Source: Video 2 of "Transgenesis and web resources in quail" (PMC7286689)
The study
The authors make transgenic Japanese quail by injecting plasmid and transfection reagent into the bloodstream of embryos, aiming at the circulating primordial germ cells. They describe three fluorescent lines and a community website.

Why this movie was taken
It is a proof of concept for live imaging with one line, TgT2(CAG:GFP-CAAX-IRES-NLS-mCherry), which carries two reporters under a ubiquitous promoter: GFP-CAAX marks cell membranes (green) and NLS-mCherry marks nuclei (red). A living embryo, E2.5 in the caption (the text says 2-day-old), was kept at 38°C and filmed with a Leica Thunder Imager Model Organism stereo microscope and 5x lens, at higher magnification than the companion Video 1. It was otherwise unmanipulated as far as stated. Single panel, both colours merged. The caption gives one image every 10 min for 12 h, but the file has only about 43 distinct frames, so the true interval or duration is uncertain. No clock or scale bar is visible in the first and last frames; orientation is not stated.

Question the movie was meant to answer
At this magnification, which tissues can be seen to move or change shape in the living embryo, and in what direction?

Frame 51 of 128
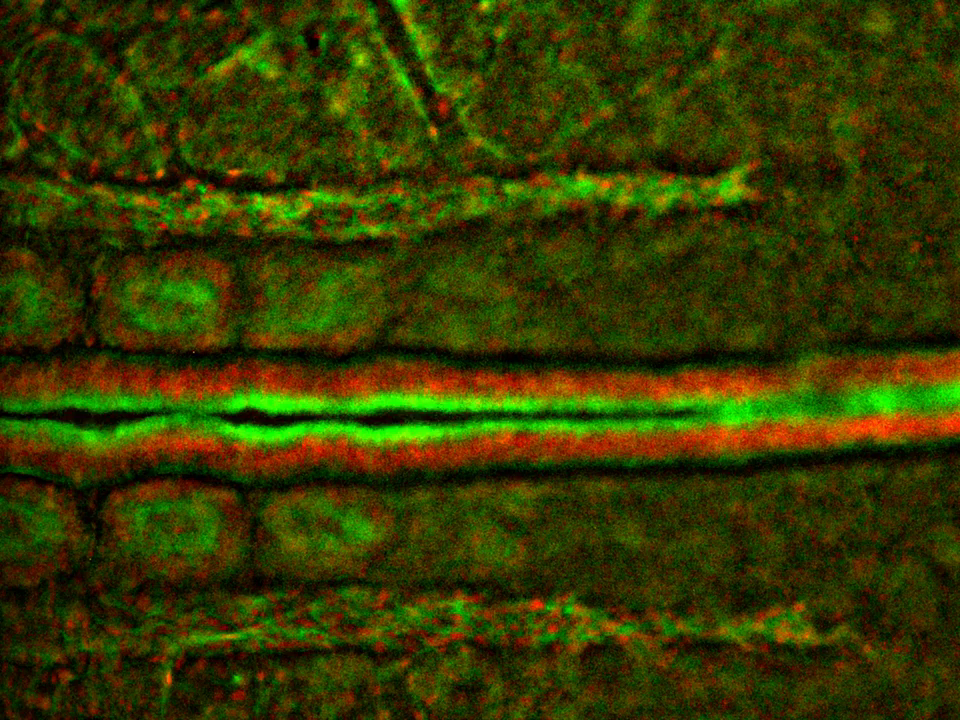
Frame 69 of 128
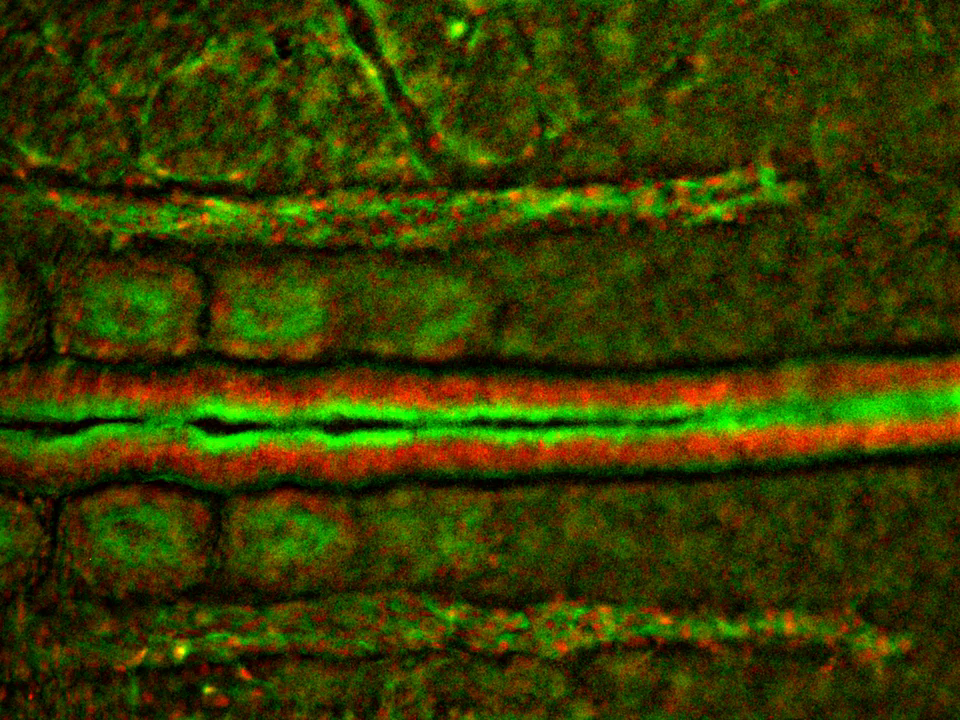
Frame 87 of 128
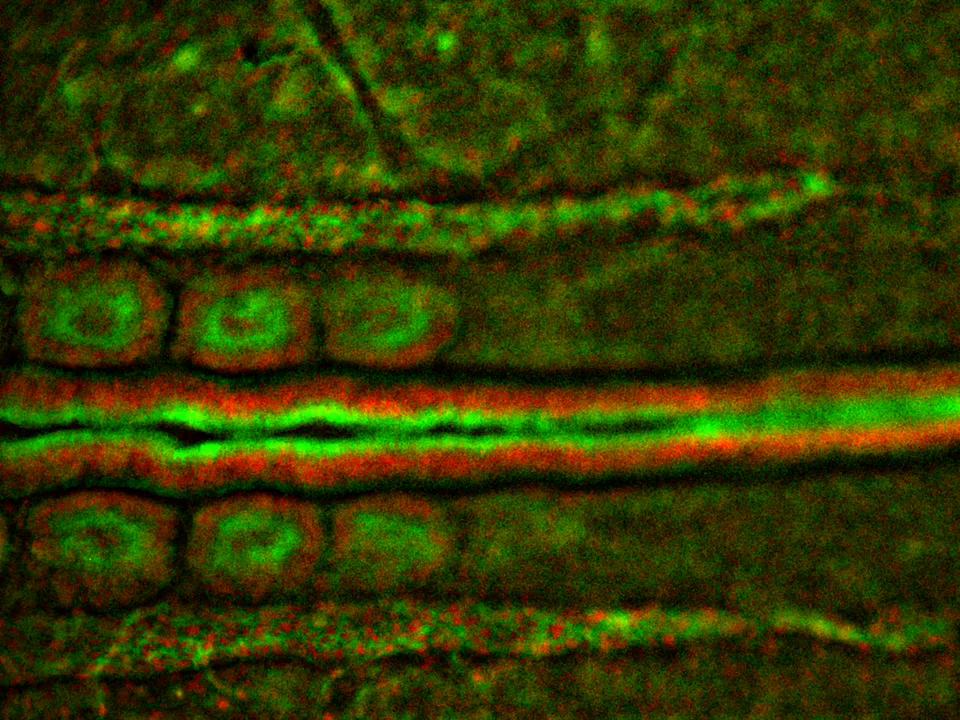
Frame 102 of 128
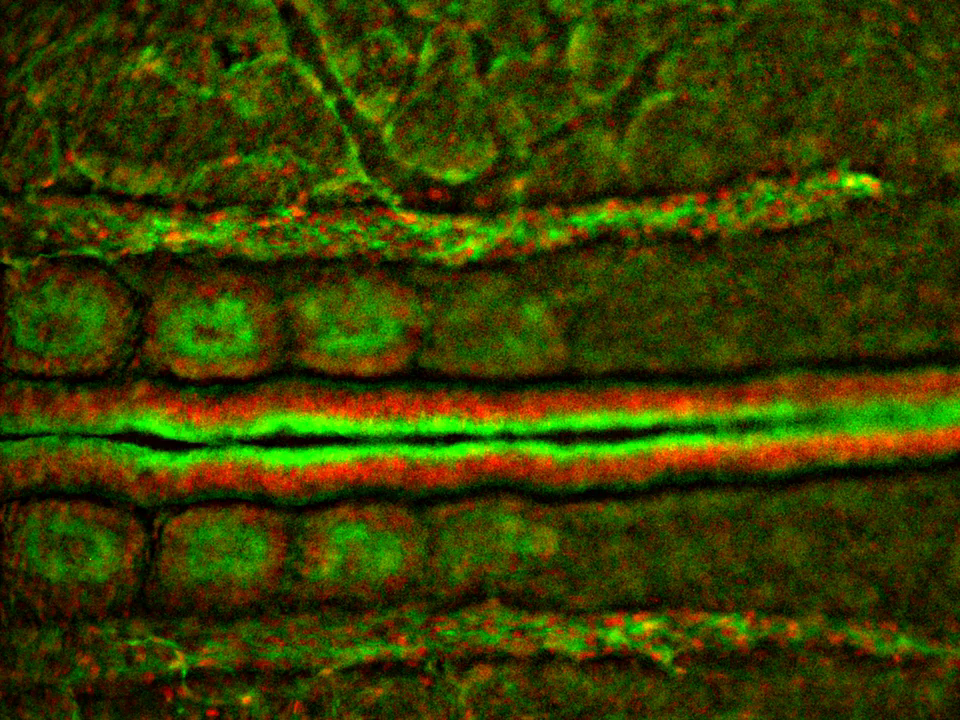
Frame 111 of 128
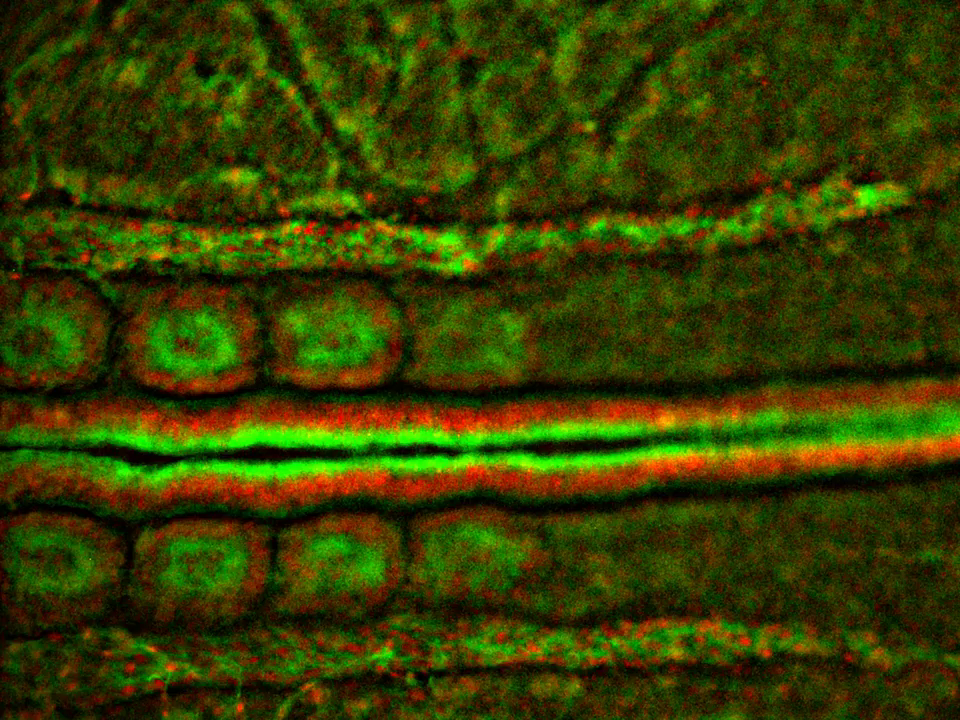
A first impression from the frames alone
The apical core first appears off-centre, as a crescent toward the posterior part of the block, then closes into a ring. Seen: the newest cores are uneven. The third block shows a posterior and medial GFP-CAAX arc around 51-65, the fourth an oblique arc in its posterior part around 69-86, and the fifth is brightest near its posterior edge around 115-122; older ones become rings. Inference: apical surface may assemble in an order within each somite, with the posterior face already organised before it separates. This is unexpected if the posterior wall is the last to epithelialise. Oblique sectioning could also produce arcs.

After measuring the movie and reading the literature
Forming somites brighten at their rear end first
In one living quail embryo, the membrane-bright centre brightened first on its tail-facing side in five of six forming body segments (somites) and later became more ring-like, an order already reported in chick.

Somites are blocks of mesoderm that change from loose cells into an epithelial ball with its inner faces meeting at a core. The first reader saw the newest cores as posterior and medial arcs that closed into rings, and thought a posterior-first order unexpected.

Three things cannot be settled here: there is no apical marker, no depth information to exclude tilt, and no second embryo at this magnification. Video 1 is too coarse.

The posterior part of the observation holds in 5 of 6 somites. The file has 43 distinct frames. After straightening on the neural tube and following the drift, the posterior half brightened first in five, with a median lead of 2.5 frames over all six. In those five the order survived 19 to 27 of 27 choices of strip, boundary and threshold. The sixth, on the lower side, mostly shows ties or the reverse, although it is brighter posteriorly throughout. A later peak near the anterior side makes the core more ring-like.

Several measurements go against a simple reading. The medial lead was not confirmed. In the newest somite of each side the posterior excess is weak, falls within the noise of about 6 grey levels at frames 16-24, and is matched by the nuclear channel at frames 24-32. Local background removal could also produce much of it there, while for older somites the simulated effect stayed below the measured one. Two of 18 strip measurements in frames 24-32 are negative. Some excess persists in mature somites, as a tilted section would give, although in most somites it grows from near zero or below.

The source paper uses this movie for the pronephric primordium and does not discuss somite cores (figures). The order is nevertheless known. The nearest paper, on chick, states that the caudal wall epithelialises well before the rostral one; N-cadherin forms a basket open rostrally and laterally that later closes into a ball, and the older rostral-first idea was revised. It links the caudal wall to signalling across the boundary, which this movie does not test. A later SEM study found dorsal and medial leads and no significant front-back difference within a somite.

So the posterior-first brightening is probably real and probably reflects the known caudal-first epithelialisation. The medial part is unconfirmed and the surprise is misplaced. What remains is a live quail illustration, from six somites of one embryo, of a sequence already described.

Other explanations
1) Local background removal by the instrument (about 10% as main cause). Dark haloes are visible and an idealised simulation makes the newest block posteriorly bright. With symmetrised measured blocks the predicted excess was at most 5.9 grey levels in the older two somites per side, against 8.8-24.7 measured; for the newest it was up to 7.5 against 3.2-15.0, so it may explain much there. Several simulated values were undefined, and the true processing is unknown. 2) Tilt or oblique section (about 12%). It predicts a fixed bias; lower somite 0 and the persistent late excess fit that, while the rise from zero or negative in the others does not. Not testable without depth. 3) More cells posteriorly (about 5%): red does not match in older somites, but does in the newest pair in frames 24-32. 4) Boundary placement or motion error (about 3%): order survived shifts of 8 px in five somites.

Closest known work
PMC2759537 (opened; 2009, chick, fixed 3D and live 4D) is nearest: the caudal wall 'indeed epithelializes well before the rostral one', and N-cadherin in the forming somite is a basket enriched medially, dorsally, ventrally and caudally, open rostrally and laterally, later a ball. Same: caudal before rostral, then closure. Different: chick, N-cadherin and cell shape; here quail, ubiquitous membrane GFP, live, and no measured medial lead. It credits Nakaya 2004 and Sato 2002 (not opened) and notes the older rostral-first idea was revised. PMC9919497 (opened; chick SEM): gradual, dorsal then medial first; no significant anterior-posterior difference within a somite, which does not support a strong bias. PMC7109633 (search summary only) concerns strain. Left as new: only the live quail illustration.

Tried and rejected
Medial lead: measured, no consistent sign. My earlier idea that the exceptional lower somite 0 already existed at the start is withdrawn: its clefts trace back to about 328 and 452 px in the first frame, behind the visible blocks. Whether the arc precedes the posterior cleft: traced cleft depth too noisy to order. Background subtraction: simulated, rejected as main cause only for the older somites. Video 1: too coarse. Videos 3-5 not opened: by caption, neural tube photoconversion and fixed light-sheet renderings.

